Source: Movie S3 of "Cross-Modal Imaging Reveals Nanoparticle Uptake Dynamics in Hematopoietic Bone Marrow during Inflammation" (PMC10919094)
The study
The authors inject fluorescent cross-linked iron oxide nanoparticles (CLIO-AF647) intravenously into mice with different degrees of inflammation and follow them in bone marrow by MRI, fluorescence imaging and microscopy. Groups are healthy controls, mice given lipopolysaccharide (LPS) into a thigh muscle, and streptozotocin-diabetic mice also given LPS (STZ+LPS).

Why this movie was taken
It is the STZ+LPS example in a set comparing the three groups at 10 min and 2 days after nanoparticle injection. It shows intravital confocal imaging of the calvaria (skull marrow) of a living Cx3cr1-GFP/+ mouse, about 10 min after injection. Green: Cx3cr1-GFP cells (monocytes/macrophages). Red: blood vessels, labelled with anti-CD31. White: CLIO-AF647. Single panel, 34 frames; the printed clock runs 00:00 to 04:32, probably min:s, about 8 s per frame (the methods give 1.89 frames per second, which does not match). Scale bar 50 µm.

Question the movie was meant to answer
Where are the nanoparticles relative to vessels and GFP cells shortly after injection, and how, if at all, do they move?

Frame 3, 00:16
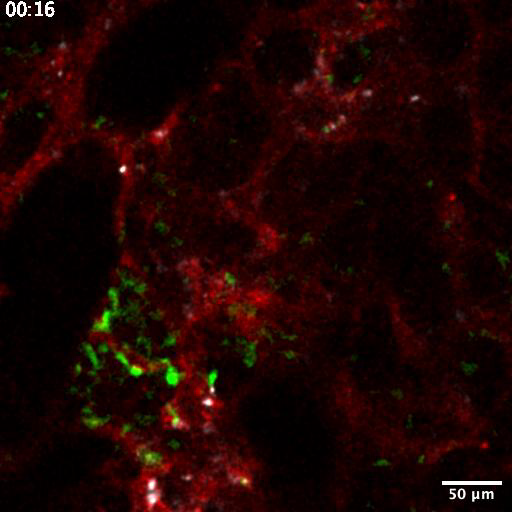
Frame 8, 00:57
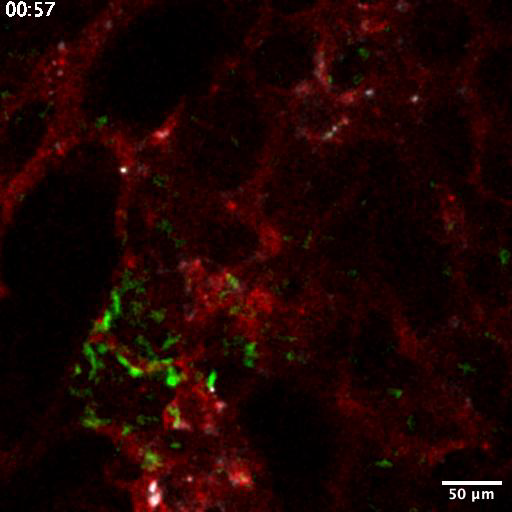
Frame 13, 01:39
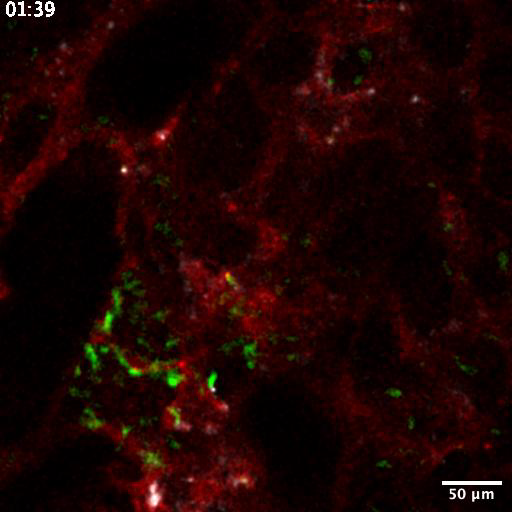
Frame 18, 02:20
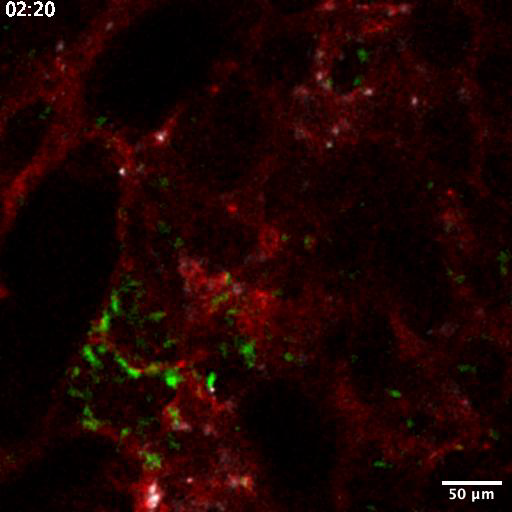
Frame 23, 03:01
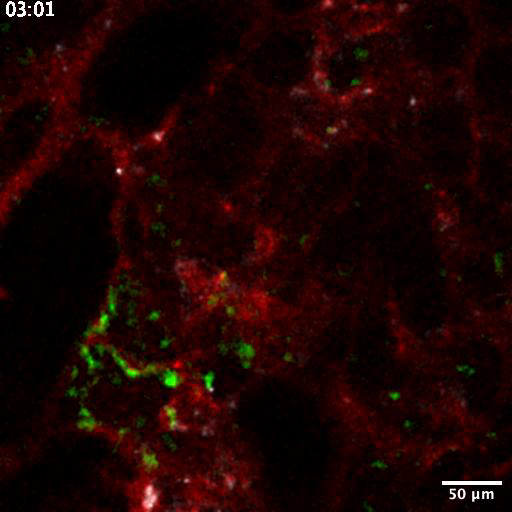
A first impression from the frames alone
A CLIO-bearing object enters a sinusoid, slows in steps, pauses at the margin and lodges on a faint side strand. Seen: a compact CLIO object about 6 µm wide is absent in frame 1. It is inside the sinusoid by frames 2-4, at the margin in frames 5-12, moves outward in frames 13-22, and is a dim spot on a faint strand to the end. Neighbouring foci do not make this journey. Established: leukocytes in inflamed vessels roll, adhere and crawl. Inference: a particle-loaded leukocyte without clear GFP may be entering a narrow side vessel or crossing the wall, which would be a cellular route for particles within minutes of injection. A particle aggregate pushed by slow flow, or a substituted second object while the signal is faint, remains possible.

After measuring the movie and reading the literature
A nanoparticle spot creeps along a marrow side strand
In one movie of inflamed skull marrow, one bright nanoparticle spot arrives in a blood vessel, slows, waits about 40 seconds at the vessel edge, then creeps about 10 micrometres along a thin vessel-marker-positive strand and stops; whether a cell carries it is untested.

What cannot be tested comes first. No leukocyte or platelet marker, plasma tracer or depth stack exists for this site, so the carrier and the lumen are unknown; the one cell marker, GFP, is negative after frame 2.

The motion is real: 1 event in 1 movie. A compact nanoparticle spot, 5-6 µm across, is missing in frame 1 and followed in frames 2-34. It arrives in a sinusoid, slows from 1.0 to 0.4 µm/s, sits at the vessel edge for 41 s (frames 7-12), then moves 10 µm outward at 6.7 µm/min and stops. A kymograph shows one unbroken line, and the resting place is near empty until frame 17. Drift does not explain it: five of six neighbouring structures move at most about 3 µm net, and the sixth measurement had no focus to follow.

The strand is a thin CD31-positive band joined to the sinusoid in projection. A narrow side branch is the simplest reading; crossing of the wall is less likely but needs depth data.

Two explanations stay close. A blood cell carrying particles (about 45%) fits the pause, the restart and a speed near the low end of published patrolling. Extra CD31 signal at the margin fits too (99.6th percentile, chosen after the fact), but it hardly follows the spot along the strand (50 vs 41) and may be vessel wall. A clump without a cell, or bound to platelets (about 40%), fits the one-way path, the arrest, the missing GFP and the loss of two-thirds of the signal by frames 11-13, which none of 18 other foci showed. Shedding or a change of depth could each cause that loss.

Creeping is not unique to this spot. Kymographs of all 13 automatic candidates keep 4 clear movers of 7 here, this one included, and 1 of 6 in the LPS movie; control and day-2 movies gave none. With one movie per group this says nothing firm about inflammation. The full sequence was seen in 0 of 5 other movies.

The source paper reports slowing and clustering of particles on vessels in bulk. Figures 8, S4 and 6 show no such trajectory. Its speed plots reach 20 µm/s, and at 8.2 s per frame 5 µm/s already means 41 µm per step, so slow movement would be poorly represented. In tumours, neutrophils and monocytes carrying iron oxide across vessel walls were filmed with markers (PMC10674452). What remains new is one marrow example with an unidentified carrier.

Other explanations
1. Cell-free or platelet-bound particle aggregate pushed by slow flow and wedged: about 40%. For: one-way path, no GFP, arrest, strong signal loss (shedding or tilting out of focus). Against: 41 s pause and restart; coated iron oxide resists occlusive agglomeration in another setting (PMC6176021). Not excluded.
2. Cell crossing the sinusoid wall: about 8%. For: it leaves the bright margin. Against: whole outward path lies on a CD31-positive strand. Needs z-data.
3. Different objects in successive frames: about 5%, mainly at frames 2 to 3; later steps are 3.3 µm or less against a 5-6 µm spot and the kymograph is unbroken.
4. Drift or focus artefact as the whole cause: about 2%. A change in depth of the object itself is likely and would explain fading.

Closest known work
PMC10674452 (opened by passages) is nearest: in mouse tumours, neutrophils capture Cy5 magnetite particles in blood and extravasate with them, monocytes with particle conglomerates cross the wall, and PLGA particles cluster along vessel edges. Same: cells carrying iron oxide seen live early after injection. Differs: tumour, marker-identified carriers. What is left as new: one unidentified spot pausing and creeping onto a CD31-positive strand in skull marrow.
PMC10919094 (opened): source; bulk deceleration and clustering only.
PMC5742122 (opened by passages): patrolling monocyte speeds; similar speed range, no particles or marrow speed in the passages read.
PMC6176021 (opened by passages): uncoated iron oxide agglomerates with NETs can occlude vessels under a magnet; bears on rival 1.
PMC11615809, PMC8089477 (search summaries only, not opened): quantum dots and neutrophils in lung; marginated neutrophils capturing bacteria in lung.

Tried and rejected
Substitution on the later path, image drift and bleaching (0 of 18 other foci fade as early): rejected. Strand separate from the vessel system: not supported, it joins the sinusoid in projection. GFP-bright carrier: not supported after f2. CLIO bleed into red: unlikely, none at the reference focus (centre 34, ring 42). Node-focus check in a check missed its target and is not used. Group difference: dropped, since 5 of 6 LPS and 2 of 7 STZ+LPS candidates failed the kymograph check and one is diffuse. In a check a fixed window lost this object (ratio 0.01) because it moves, so its fading is taken from a check.

